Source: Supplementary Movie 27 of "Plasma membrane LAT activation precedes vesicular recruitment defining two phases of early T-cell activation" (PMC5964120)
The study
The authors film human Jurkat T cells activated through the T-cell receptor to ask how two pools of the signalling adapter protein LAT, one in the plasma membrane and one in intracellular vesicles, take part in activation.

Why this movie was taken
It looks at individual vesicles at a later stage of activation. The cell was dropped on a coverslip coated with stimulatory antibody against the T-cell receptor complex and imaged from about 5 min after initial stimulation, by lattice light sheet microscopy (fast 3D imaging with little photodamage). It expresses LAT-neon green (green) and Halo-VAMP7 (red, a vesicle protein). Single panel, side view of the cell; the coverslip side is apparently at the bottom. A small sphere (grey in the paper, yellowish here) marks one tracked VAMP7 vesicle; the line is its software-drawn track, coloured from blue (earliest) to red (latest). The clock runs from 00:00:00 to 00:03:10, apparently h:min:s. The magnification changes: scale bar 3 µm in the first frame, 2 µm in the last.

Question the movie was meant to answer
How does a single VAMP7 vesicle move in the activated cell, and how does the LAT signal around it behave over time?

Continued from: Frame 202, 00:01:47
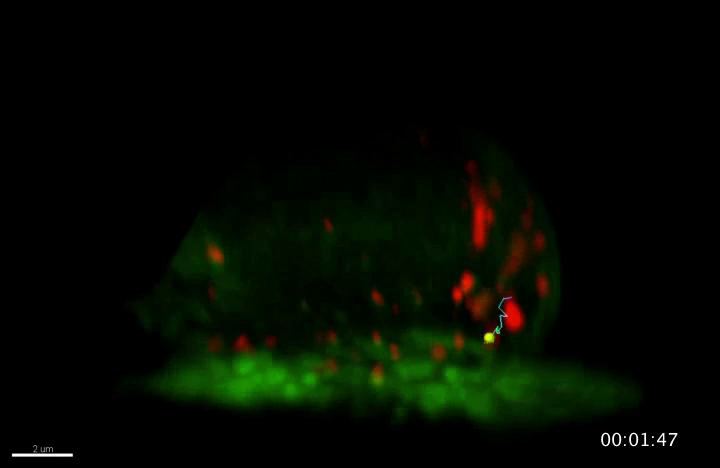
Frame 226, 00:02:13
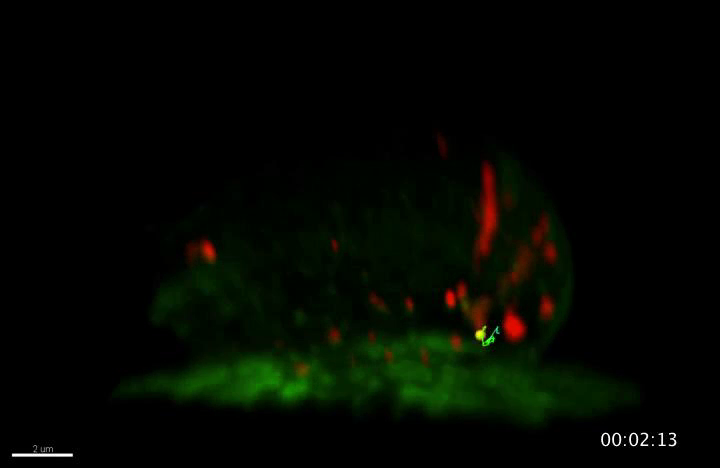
The marked VAMP7 vesicle lingers at the edge of the LAT-rich zone, then makes the reversal its track predicted. It settles about 0.2 µm lower by 111 s and barely moves until 120 s, with VAMP7 signal around and below it. It then retreats about 0.6 µm by 126 s, fastest in the first 3 s (over 0.1 µm/s), and gives back about half by 133 s. The large VAMP7 compartment beside it does not rise at all but keeps sinking slightly, so passive drift does not explain the retreat; dynein or an elastic tether could.

As the vesicle backs up, from 124 s, the diffuse VAMP7 membrane above tapers down to meet it, with a faint LAT-positive strand along one side, and little VAMP7 is left at the place it vacated. This looks like contact with a mixed LAT-VAMP7 compartment, although the tracking may instead have passed to the tip of that membrane. No LAT clearly stays with the vesicle, so exchange is only a possibility.

At the distant contact, several VAMP7 puncta fade by 133 s. Fusion or movement in depth could do this, weakening my suggestion of steady accumulation there.

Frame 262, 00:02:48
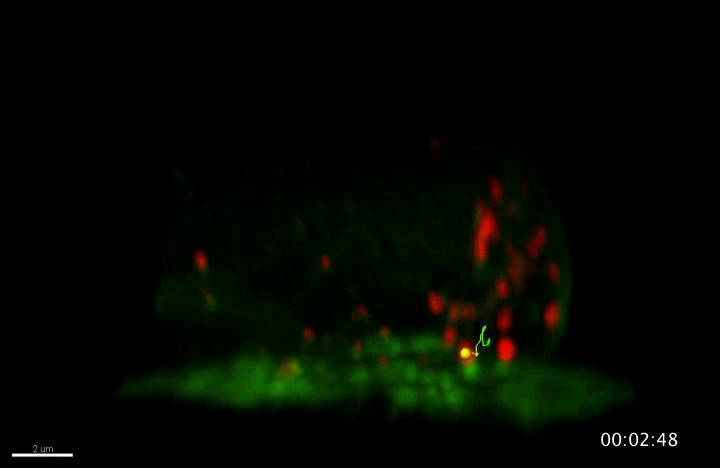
The marked VAMP7 vesicle makes its last approach, and LAT then accumulates beside it, the clearest local LAT change so far. The vesicle descends about 0.7 µm by 145 s; the large VAMP7 compartment beside it sinks about 0.5 µm meanwhile, so much of this may be shared settling of the cytoplasm. It then holds almost still until 155 s and slides roughly 0.3 µm sideways. Tethering or cortical actin could impose the pause. The VAMP7 membrane that had tapered to meet it becomes a beaded strand ending at or beside the vesicle until about 152 s, and by 155 s that link is gone, leaving a separate mixed LAT-VAMP7 patch above.

Weak LAT beneath the vesicle at 149 s becomes a compact spot by 152 s, about three times its surroundings and already brighter than the contact LAT. It persists to 168 s, about half a micrometre away on the contact side. LAT therefore rises while the strand still reaches the vesicle, not after it has gone. The spot shifts less than the vesicle, and VAMP7 around the marker strengthens, so this looks more like LAT gathering in adjoining membrane or a second vesicle than LAT loaded into the marked vesicle or full fusion. A membrane fold is also possible.

The large VAMP7 compartment nearby lengthens and becomes two bodies by 165 s, consistent with fission. A fainter LAT spot lies beneath it at 168 s, so such LAT accumulation may not be unique to the marked vesicle.

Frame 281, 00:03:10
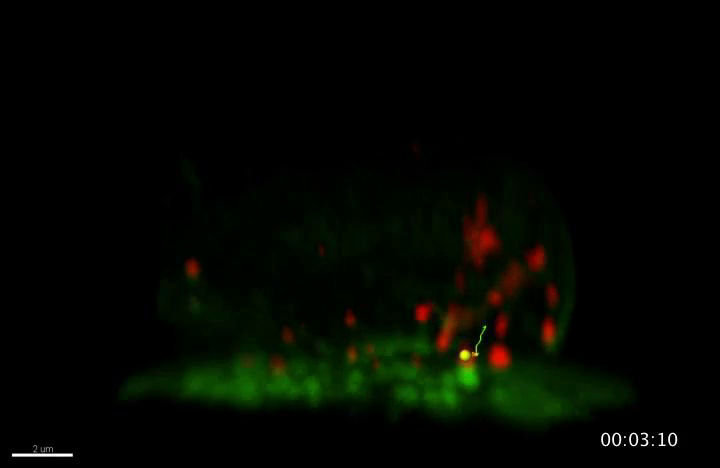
The marked VAMP7 vesicle stays docked or corralled above the contact while LAT builds up beneath it. The marker shifts sideways by about 0.35 µm and returns almost to where it was 22 s earlier, but the VAMP7 signal around it and the LAT spot hardly follow, so these shifts are probably partly localisation error and the vesicle itself is close to stationary, as a tether or cortical actin would allow. The adjoining LAT spot brightens and enlarges toward the contact, most clearly from 177 s. By 190 s it is the brightest LAT in the cell, nearly twice the brightest contact patches, although LAT overall has slowly faded. VAMP7 between marker and spot is also stronger than before the spot appeared, and overlaps its upper edge, so the two remain apposed but mostly separate, with no sign of full fusion. LAT could be clustering in the contact membrane or in another vesicle; transfer from the marked vesicle is not shown.

The large VAMP7 compartment nearby gains no comparable LAT, which weakens my suggestion that such accumulation was general, although one neighbour cannot prove specificity.

Above, a VAMP7 punctum joins the mixed LAT-VAMP7 patch to form an elongated body by 184 s, through fusion or simple alignment. The upper VAMP7 compartment also becomes lobed from 177 s, so these membranes are still remodelling.

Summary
In this activated Jurkat T cell, LAT is concentrated in the contact membrane, where T-cell receptor signalling is expected, while VAMP7 marks a crowd of compartments beside the presumed nucleus and scattered vesicles below. The marked VAMP7 vesicle starts about 3 µm above the contact, within a VAMP7-rich extension that lengthens with it for 0.7 µm by 6 s. It then hovers on that membrane until 51 s, breaks away by 64 s, pauses by 73 s, and reaches the upper edge of the LAT-rich zone by about 83 s. There it lingers, retreats 0.6 µm by 126 s, and descends again by 145 s. Compact LAT appears on its contact side by 152 s and brightens to 190 s, with VAMP7 still present. The cell reshapes meanwhile: the near flank draws in by about 2 µm or more during the first minute, and a large neighbouring VAMP7 compartment ends about 3 µm lower. The vesicle's abrupt steps are largely its own, but much of its net descent is shared with its surroundings.

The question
The movie answers the movement part clearly and the LAT part partly. The vesicle moves toward the contact in short steps with pauses and reversals (6, 51, 64, 126 and 145 s), then stays confined near the LAT-rich base. Its path totals about 11 µm, some of it localisation error, for a net 3 µm in 190 s. The fastest steps, about 0.16 µm/s averaged over 3 s, are slower than motor runs on reconstituted vesicles (around 0.4 µm/s for dynein, PMC10662051), so tethering, opposing motors, obstruction and passive settling may all contribute. LAT around it is low for most of the journey, with brief, unsustained overlaps (57–60 and 96 s). A lasting rise appears only beneath it, from about 150 s to 190 s, ending as the brightest LAT in the cell although LAT overall fades. This links vesicle arrival and LAT accumulation in place and time. It does not show that the vesicle delivered LAT, caused clustering or fused: the spot stays mostly separate, VAMP7 persists and even strengthens beside it, and the movie ends there.

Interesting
First, a mixed LAT-VAMP7 membrane tapers to meet the vesicle from 124 s and a VAMP7 strand still reaches it at about 149–152 s, just as LAT rises beneath; the link is gone by 155 s. The strand could exchange cargo or membrane with the vesicle. Confidence is low, because overlap in this projection could look identical. Photoactivating LAT in that compartment and following it in 3D would test transfer.

Second, large VAMP7 compartments become two bodies (99–107 and 165 s), suggesting that they divide to supply smaller carriers. Confidence is moderate for the shape change but low for fission, since abutting vesicles could slide apart. A luminal marker bleached in one half would test continuity, and dynamin inhibition would test one mechanism.

Third, the vesicle repeatedly backs away from the contact toward its parent membrane before 51 s while its neighbours stay level or sink. This suggests a tether or a motor. The retreat is clear, but its cause is uncertain: in T cells the centrosome moves to the synapse within minutes of stimulation (PMC6608937), and with no centrosome label here the direction in which dynein would pull is unknown. Imaging microtubules and the centrosome while acutely inhibiting dynein would help separate these possibilities.

